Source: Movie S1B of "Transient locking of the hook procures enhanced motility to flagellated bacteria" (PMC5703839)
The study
The authors film fluorescently labelled flagellar filaments of swimming bacteria in soft agar and in a liquid crystal, to learn how bacteria change direction in restrictive environments. A rotary motor in the cell envelope turns a helical filament through a short flexible joint, the hook. Filament shape is used to infer rotation: the normal form is left-handed and goes with counterclockwise rotation; curly and semi-coiled forms are right-handed and go with clockwise rotation.

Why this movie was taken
It is one of several examples (S1A to S1E) of single bacteria in 0.3% agar at room temperature. The strain is Salmonella EM800, which makes only one flagellum. Cysteines in the filament protein carry an Alexa Fluor dye (488 or 546; which one is not stated here), shown in green. The agar is not visible. Single panel, 193 frames per second, printed clock 0 to 1238 ms. No scale is given for this movie. The circle with an arrow at lower left is an added graphic, probably marking rotation direction, but this is not stated.

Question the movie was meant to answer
How do the shape, rotation and orientation of the filament, and the position of the cell body, change over time in agar?

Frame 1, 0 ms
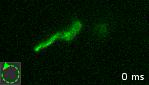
This Salmonella cell carries a single flagellum, so one motor drives all its propulsion. The motor, powered by ions flowing through its stator units, turns the flexible hook, which passes torque to a helical filament of thousands of flagellin subunits. In liquid, counterclockwise rotation keeps the filament in its left-handed normal form and pushes the body forward. When CheY-P binds the motor it switches to clockwise, and the reversed torque can convert the filament to right-handed curly or semi-coiled forms. In agar, the polymer mesh can block the body from turning freely, so the movie asks whether changes in filament shape and rotation help the cell to redirect or back out.

At the start, the filament is extended rather than wrapped or tightly coiled: dye on its flagellin traces a thin, gently wavy line that broadens toward one end. That extended shape fits the normal form and counterclockwise rotation, but a single projection cannot show handedness or spin. The broad, dimmer end is probably the cell body or filament blurred by rotation or defocus. A separate faint patch beyond it could instead be the weakly labelled body, so which end holds the motor remains open until the parts move.

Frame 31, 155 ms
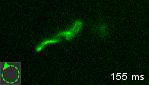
The motor is turning the filament fast, but the cell is going nowhere. The filament's bends run along it from the cell toward its free tip, and the pattern repeats about every 12 ms, while the broad end holds its place and tilt. That is what a helix spinning about its axis looks like in projection, at roughly 80 turns per second. Bends that run tipward push the cell forward, as expected of a left-handed helix turned counterclockwise. A faster turn sampled too sparsely could mimic this rate, but the slowest such alternative would send the bends toward the cell. The filament keeps its gentle, extended waves, so there is no sign of a curly or semi-coiled form; handedness itself still cannot be read.

The broad end keeps a steady rod shape as the thin part changes, so it is now best read as the cell body, with the motor near the bright junction. The separate faint patch is probably something else out of focus. Thrust without progress suggests that the agar mesh is holding the body.

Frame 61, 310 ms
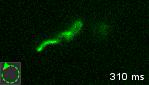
The cell stays trapped, and its filament keeps the same extended form, so nothing here suggests that the motor has reversed. The filament's waves flatten and steepen again within a few frames, over and over, with a repeat of about 14 ms, or roughly 70 to 75 turns per second. This is slightly slower than in the first 155 ms, though the difference is small. The bends still run from cell to tip, so rotation that pushes the body remains the best reading. Half a wave spans about four tenths of a body length and the waves stay shallow, a steady shape consistent with the normal form.

The filament advances neither its tip nor the cell body, and the body keeps its tilt, which strengthens the case that the agar mesh is holding the cell. The filament is clearly not stalled, so the motor still delivers torque through the hook and the resulting thrust is taken up by the surrounding polymer.

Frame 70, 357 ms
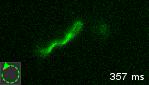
The motor is still driving the trapped filament, and the rhythm continues at first. The filament shows nearly the same bend pattern at 310, 326 and 341 ms and looks straighter at 331 ms, a repeat of about 15 ms, close to or slightly slower than the earlier rhythm of 12 to 14 ms.

That rhythm then falters: by 352 ms the filament's outer part blurs, and at 357 ms, when the old pattern was due, its sharp bends lie closer to the body and its tip is smeared. The motor may be slowing or beginning to reverse, with torque starting to reshape the filament from the hook end. A tilt of the tip out of focus would look similar, and no right-handed coil is evident. The cell body holds its place and tilt, consistent with the agar still confining it.

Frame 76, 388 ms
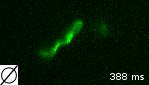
The motor probably slows through this interval and then may stop. Between 357 and 378 ms the filament still changes shape, but neighbouring frames resemble each other more than before, with the change per frame down by roughly a third. The smeared tip sharpens again from 367 to 378 ms with the extended form still present, so there is no reversal here, but the earlier falter fits a motor losing speed.

At 388 ms the rotation graphic is replaced by a struck-through circle, which probably means the authors judged that rotation had paused. In their other agar examples the same mark always sits between counterclockwise and clockwise, sometimes while the filament is already being reshaped, so it may mark a transition rather than a full stop. The filament's outer part is blurred and bent aside, from residual motion or from leaving focus, and one frame cannot show a stop.

In other work, motors pause briefly, often around switching, when CheY-P binds the rotor; a stall under load is another possibility here. A pause would remove thrust and let twist in the hook and filament relax. The filament forms no clear right-handed coil, and the body stays put, so nothing yet shows reversal or escape.

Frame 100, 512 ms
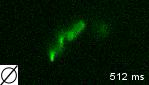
The motor's fast turning has now all but stopped, which the single frame at 388 ms could not establish. The change in the filament from frame to frame falls to about a third of its earlier level and stays there, broken only by a short shift around 425 to 440 ms. This agrees with the struck-through graphic, although very slow turning remains possible.

The cell body is the first part to respond. Between about 395 and 425 ms it tips by some 15 to 20 degrees toward a flatter angle, while the filament's outer part keeps its pose and its inner part is left running at a steeper angle to the body. The filament's outer part then swings over by about 440 ms, its tip settles, and a bend sharpens beside the body through 512 ms. Stored twist relaxing through the hook, or elastic recoil of strained agar once thrust is gone, could drive this, with the flexible hook as the pivot.

The filament still looks extended, so the pause comes without an obvious change to a curly or semi-coiled form. The body turns in place without travelling, consistent with confinement. Whether CheY-P binding or mechanical load caused the pause cannot be told from this movie.

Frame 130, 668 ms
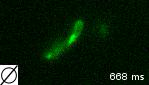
The motor probably stays paused, and the cell body now pivots well before the filament gives way. From 512 to 616 ms the filament keeps its bend beside the body and its tip barely moves; its middle stretch alternates between sharp and smeared, so small wobbling or slow turning remains possible. From about 620 ms the body steepens steadily, by roughly 25 degrees in 45 ms, while the filament's tip stays nearly fixed.

Between 663 and 668 ms, within a single frame, the filament's inner part then flips to the other side, reversing the bend at the body, and its tip shifts slightly outward. A gradual turn followed by a sudden flip looks like the release of a strained filament, for example one whose outer part is held by the mesh while its base is being turned. Slow torque from the motor could supply the strain, as could relaxing agar, although the graphic still marks a pause. A roll of the bent cell about its long axis could also look like this.

The filament is too blurred at 668 ms to judge its form, so this is not evidence of a switch to curly or semi-coiled. The body has reoriented within its place, without clear escape.

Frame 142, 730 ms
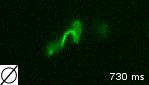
The filament is now bending sharply close to the cell body, the first clear change in its shape since the motor apparently paused. Until about 709 ms it lies roughly in line with the body and its outer part only wavers. By 720 ms its inner part has risen into an arch, and by 730 ms the arch is tight, leaving the body's lower pole beside it, while the tip shifts only slightly. The bright junction seen before was therefore probably filament overlapping the end of the body.

The arch is about three times as deep as the filament's waves were while it was turning, so it is not simply one of those waves rolling into view. Because the bend forms beside the hook, clockwise torque may be starting to convert the filament to a right-handed form from its base; in other work, conversion after reversal does run gradually from base to tip (PMC8291660). The graphic still marks a pause, however, and handedness is unreadable, so elastic folding near the hook remains possible. The body becomes nearly upright but has not escaped.

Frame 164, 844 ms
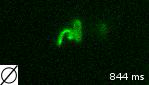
The filament keeps its arch beside the cell body and then appears to draw in, so the bend seen at 730 ms was not a momentary fold. Through 808 ms the arch changes little in size, while the outer part fades at 751 ms and returns by 766 ms, probably by tilting out of focus. From 823 ms the outer part fades again, and by 844 ms only a short hook-shaped arch remains, with a bright spot beside the body's lower half where the filament probably runs toward or away from the viewer.

This compact, strongly curved shape fits a filament starting to convert to a right-handed form near its base, perhaps semi-coiled, under slow clockwise torque. The earlier fade and recovery mean that the shortening could still be tilt, and handedness remains unreadable. The graphic still marks a pause, so passive bending at the hook is also possible. The body stands nearly upright and stays in place, so the cell has gained no visible escape yet.

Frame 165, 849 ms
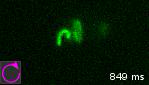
The motor has probably restarted, now clockwise. Within one 5 ms frame, the authors' pause mark gives way to a circular arrow that appears to point clockwise, so their reading is that the long pause ends in a reversal. The filament gives modest support: its arch closes into a tighter, rounder hook, and the bright spot noted at 844 ms is now the end of the arch's inner limb, separated from the body by a dark gap. The filament must still cross that gap to reach its motor, so this stretch is probably out of focus or blurred by motion.

Reversed torque entering through the hook would favour conversion to a right-handed form, beginning near the body, and the strong curvature fits this. Handedness and spin remain unreadable, however, and a slight roll of the existing arch could look the same. The body blurs a little but stays in place, so renewed torque has not yet freed the cell.

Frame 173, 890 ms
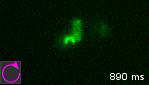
The filament is probably converting to the curly form under clockwise torque. The tall arch persists at 854 ms, but by 865 ms the filament has become a low zigzag of closely spaced bends leaving the body's lower end, and it keeps this pattern through 880 ms. Each wave is now about half as long as the filament's waves were at the start of the movie. A halving fits a change from normal to curly: in E. coli, curly filaments have a pitch of about 1.3 µm against 2.5 to 3.0 µm for normal ones (PMC7522084). Tilting a normal filament could also crowd its waves together, by about 60 degrees for this much, so handedness would be needed to be sure. In other work, clockwise torque takes a filament through semi-coiled to curly (PMC8291660), so the arch may have been an intermediate.

The filament's outer part then fades, leaving haze and one small arch by 890 ms, probably because it tilts out of focus; it need not have shortened. The filament now visibly meets the lower end of the body, with the motor probably nearby and an unresolved stretch across the earlier gap. It lies at a steep angle to the body, as a flexible hook allows, but the cell has barely moved.

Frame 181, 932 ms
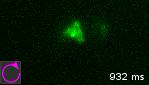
The filament is probably still turning under clockwise torque, and it now swings against the cell body, which pivots in response or together with it. Through 911 ms the small arch stays near the body's lower end, though it blurs from frame to frame. Between 916 and 927 ms the filament's bright part shifts to about mid-body and its haze spreads into a fan, while the body's lower end swings away from it. At 932 ms both keep this arrangement.

The fan could be a compact helix turning faster than the camera resolves, or one pointing toward or away from the viewer. No coil can be traced, so this neither confirms the curly form nor shows the filament wrapping the body. The mid-body contact weakens my earlier placing of the motor at the lower end: the motor may sit on the side, or the filament may simply overlap the body. The cell has reoriented again, with little net travel.

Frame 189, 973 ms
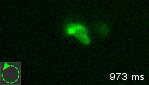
The cell body finishes a pivot that exchanges its two ends relative to the filament, and the motor probably switches back to counterclockwise just afterwards. From 932 to 968 ms, still under the clockwise mark, the body turns from nearly upright to a diagonal. Its lower pole, which had been next to the filament since the start, swings away, while the pole that had been farthest from the filament comes to lie beside it. The body stays close to full length in projection until the filament covers its upper part, so it turned mainly within the plane of view rather than flipping through it. Clockwise torque acting through the flexible hook, with the agar as a brace, could drive this turn.

A motor at either pole would not let the ends change places like this, because the filament would stay with its own pole. A motor on the side of the body, with the rod pivoting about it, fits better.

At 973 ms the circular arrow appears to point counterclockwise, so the authors read a second reversal, probably as CheY-P leaves the motor. The filament does not yet show it: it has drawn into a compact mass, which could be a tight coil or a helix seen end-on. The body has shifted slightly, without clear escape.

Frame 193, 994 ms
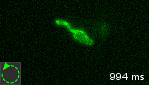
The filament is now catching up with the motor's second reversal, probably returning to the left-handed normal form under counterclockwise torque. Within about 20 ms it opens from the compact mass: an arc runs over the body's upper end at 979 ms, a bent length emerges by 984 ms, and by 994 ms it trails from that end as a shallow wave almost in line with the body. The tip moves outward fastest at first, then slows. A helix swinging from end-on into the focal plane would also appear to lengthen, and handedness remains unreadable.

The filament now trails past the opposite pole from the one it trailed past at the start, and the cell measures about a sixth shorter from filament tip to far pole than it did then. Both fit a motor on the side, nearer the pole that now leads, so that more of the filament lies alongside the body. A bright line along the body's upper flank is probably that overlapping stretch.

The body's far end advances slightly away from the filament over successive frames. This fits renewed thrust pushing the body along its new axis, but the shift is too small to establish escape.

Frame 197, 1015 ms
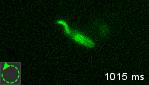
The motor is now probably turning the filament steadily counterclockwise, which makes the return to the normal form more convincing than a brief swing into focus. The filament stays extended behind the body while its wave changes every frame: it straightens by 1004 ms, then at 1010 ms nearly regains its 994 ms bend pattern. That repeat of about 15 ms is close to the rhythm before the pause, though so few frames cannot fix a speed, and handedness remains unreadable.

The filament's tip and the body's leading end both shift slightly the same way along the cell's new axis, more consistent with thrust moving the whole cell than with the filament unfolding. The step is small, so escape is not yet shown.

The filament's inner end shifts from the body's upper flank toward the middle of the trailing pole. If the motor sits on the side, this is what a body rolling counter to the filament would show as it carries the motor round; the turning wave itself could also produce the shift.

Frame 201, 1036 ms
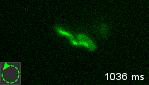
The motor is probably still turning the filament counterclockwise, while the cell body rolls the other way in response. The filament keeps its extended, wavy form, and a similar bend returns every second frame (1015, 1025 and 1036 ms), each time closer to the body. A 10 ms repeat is so close to the camera's limit that it gives no reliable speed, and the bend's apparent travel could come from the sampling.

The filament's inner end moves from the trailing pole at 1015 ms to the body's lower flank by 1030–1036 ms, where a bright line runs well along the body. It overlapped the upper flank at 994 ms, so a motor on the side, carried round by slower body roll, is the likeliest arrangement. Wobble of the body or hook could mimic this.

The body's leading end edges forward again, and the filament's tip moves a similar, slightly smaller distance, so the whole cell appears to be starting to move. The gain is under a tenth of a body length, so escape remains unproven.

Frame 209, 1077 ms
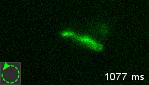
The cell is now swimming along its new axis, the clearest sign yet of release. The body's leading end advances by roughly a third of a body length by 1077 ms, and the filament's tip by about a quarter over the same time, so the whole cell translates rather than the filament unfolding. This is a rate of six to eight body lengths per second. Counterclockwise torque on the trailing filament would provide this thrust, probably because the reorientation has pointed the body toward an opening in the agar mesh. The distance is still short, so the cell could be caught again.

The filament stays extended as its wave keeps changing, consistent with the normal form, and the body swings more nearly into line with it. The inner filament lies along the body's lower flank until about 1067 ms and then overlaps the upper flank again, as at 994 ms. If this is body counter-roll, half a turn takes about 50 to 60 ms and a full turn somewhat over 100 ms, though a single cycle could also be wobble.

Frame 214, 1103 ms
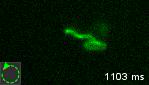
The motor probably keeps turning the filament counterclockwise and the cell keeps advancing, but more slowly. The body's leading end and the filament's tip both move forward by about a tenth of a body length, around four body lengths per second, or half the rate of the previous 40 ms. The agar may be resisting the cell more here, though a swing of the body also alters how far its end appears to move.

The filament alternates between two bend patterns from frame to frame, repeating every 10 ms or so. This fits steady rotation of an extended, normal-form helix, but the repeat sits at the camera's limit and hides the true speed.

As the body's trailing end drops away from the filament, a bright line is seen running from the filament along the body's upper flank to about mid-body. This supports a motor on the side, with the hook allowing the angle. The body stands out of line just when the motor would be on its upper flank, so the swing may be part of the body's roll and wobble rather than a fresh snag. The line stays on that flank throughout, as a roll of somewhat over 100 ms per turn would allow.

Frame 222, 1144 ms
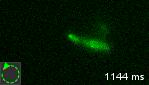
The cell keeps swimming forward and pulls body and filament back into line, probably because counterclockwise torque keeps the trailing filament pushing. The body's leading end and the filament's tip advance together and steadily, each by about a sixth to a fifth of a body length, at some four to five body lengths per second. The slowing at 1103 ms was therefore not an arrest. By 1144 ms the body has tilted and the filament has swung toward its axis, undoing the earlier angle, as a flexible hook permits.

From 1118 ms the filament's inner part dims and the body's outline softens while the tip stays comparatively distinct. The cell is probably tilting partly out of focus, though faster turning or body wobble could contribute. The waves become hard to follow, so continued rotation in the normal form rests mainly on the unchanged counterclockwise mark and the steady advance. The line along the upper flank also fades by about 1119 ms, as it would if the motor were rolling round to face toward or away from the viewer.

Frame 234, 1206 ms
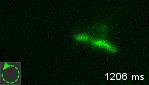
The cell keeps swimming along its new axis at an even pace, probably still pushed by counterclockwise torque on the trailing filament. The body's leading end advances about a third of a body length by 1206 ms and the filament's tip about a quarter, both steadily, at four to five body lengths per second. A slow free-swimming cell could move at this sort of rate, so the agar no longer needs to be holding the cell firmly, although it may still slow it.

From 1155 to 1175 ms the filament is clear again as an extended wave, so its dimming at 1144 ms was probably tilt or focus. Its bend drifts only gradually between samples about 10 ms apart, as expected if rotation nearly repeats at that interval. By 1206 ms its middle fades again.

Between about 1155 and 1190 ms the filament enters the body from its lower side, with a bright streak along the lower flank at times. After the upper flank at 1103 ms, this is the opposite side again, as a motor on the side carried round by body roll would show. The join between streak and filament is not visible in every frame, so labelled envelope or wobble cannot be excluded. The body also steepens and appears to narrow, which fits rolling.

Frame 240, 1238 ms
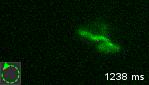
The motor probably keeps turning the filament counterclockwise to the end of the movie, and the cell still swims forward. The body's leading end and the filament's tip both gain roughly a tenth to a fifth of a body length, so thrust is moving the whole cell at about the same pace as before. The filament stays extended and alternates between two bend patterns about every 10 ms, as before, which fits rotation in the normal form without revealing its speed.

The body's trailing end drops away from the filament, as at 1103 ms, and by 1238 ms the filament runs unbroken over the upper flank to beyond mid-body. The filament has thus lain on the upper, lower, upper, lower and again upper flank since 994 ms, one cycle taking roughly 0.1 to 0.14 s. That regularity favours a motor on the side of a body rolling slowly against the filament, with the swings out of line as part of the roll, although overlap and wobble remain possible.

Overall, the body turned in place during the pause and the clockwise interval, exchanging its leading and trailing poles, and forward progress followed the return to counterclockwise. The cell swims about one body length along its new direction, too little to show that it is free of the mesh.

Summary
This Salmonella cell has one motor, which turns its filament through the flexible hook. From 0 to 383 ms the filament stayed extended while bends ran from cell to tip, at about 80 turns per second falling to about 70–75, then slowing from about 350 ms. The body went nowhere, probably because the agar held it. From 388 to 844 ms the authors mark a pause, and the filament's rapid change did stop. Body and filament then moved in steps: the body tipped flatter by about 420 ms and steepened from 620 ms, the filament flipped sides at 663–668 ms, and a deep arch formed beside the body from 720 ms.

From 849 to 968 ms, under the clockwise mark, the filament became a zigzag with half its former wavelength, then a compact mass, suggesting a right-handed form. Meanwhile the body pivoted from nearly upright to diagonal. Counterclockwise rotation is marked from 973 ms, and by 994 ms the filament trailed from the opposite pole. Between 1036 and 1238 ms the whole cell swam roughly one body length at four to five body lengths per second.

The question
The movie answers this partly. Orientation and position are clear: the body is held in place until the pause, nearly upright by 730–890 ms, realigned by 1036 ms, and displaced along its new axis by 1238 ms. Its heading changed by about 80 degrees in projection, but not by the short way: the body axis swept about 100 degrees in the other sense, so that leading and trailing poles changed places. More than half of that turn was complete before the clockwise mark.

Filament shape is partly resolved: extended early and late, arched at 730–854 ms, a zigzag at 865–880 ms, compact by 968 ms. Halved wavelength supports the curly form, but tilt could mimic it and handedness is unreadable. Tipward bends support counterclockwise rotation of a left-handed helix early on. Later directions rest on the authors' graphic, and the late speed is hidden by sampling. One cell cannot show that reversal caused release.

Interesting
First, the body turned and the filament arched well before the clockwise mark; the arch is about three times as deep as the normal waves and precedes the mark by over 100 ms. Slow clockwise torque may begin before rotation is obvious, or a relaxed, strained filament may fold at the hook. Confidence is low. The pause here lasts about 460 ms, against 50 to 170 ms in the four other agar examples. Faster three-dimensional imaging, with a marker on the body to track its counter-rotation, could separate these.

Second, the motor probably sits on the side, nearer the pole that ends up leading. The poles exchange, the cell is about a sixth shorter from filament tip to far pole afterwards, and the filament alternates between the body's flanks every 0.1–0.14 s per cycle, as counter-roll would give. Confidence is moderate. A side motor gives torque more leverage to turn a trapped body. Labelling a motor protein such as FliM alongside the filament, and comparing turning angles between cells with polar and lateral motors, would test it.

Third, the cell moved fastest at 1041–1077 ms and then at a steadier pace. If the filament turns at 80 to 95 per second, the cell gains 6–7% of a wavelength per turn, similar to about 5% calculated from values for free-swimming E. coli (PMC7522084). The agar may therefore hold it much less along the new path. The swing near 1103 ms recurs near 1238 ms and may be body wobble rather than a snag. Confidence is low to moderate, because the late turning rate is assumed. Faster imaging of many cells, with beads reporting gel movement, would help.

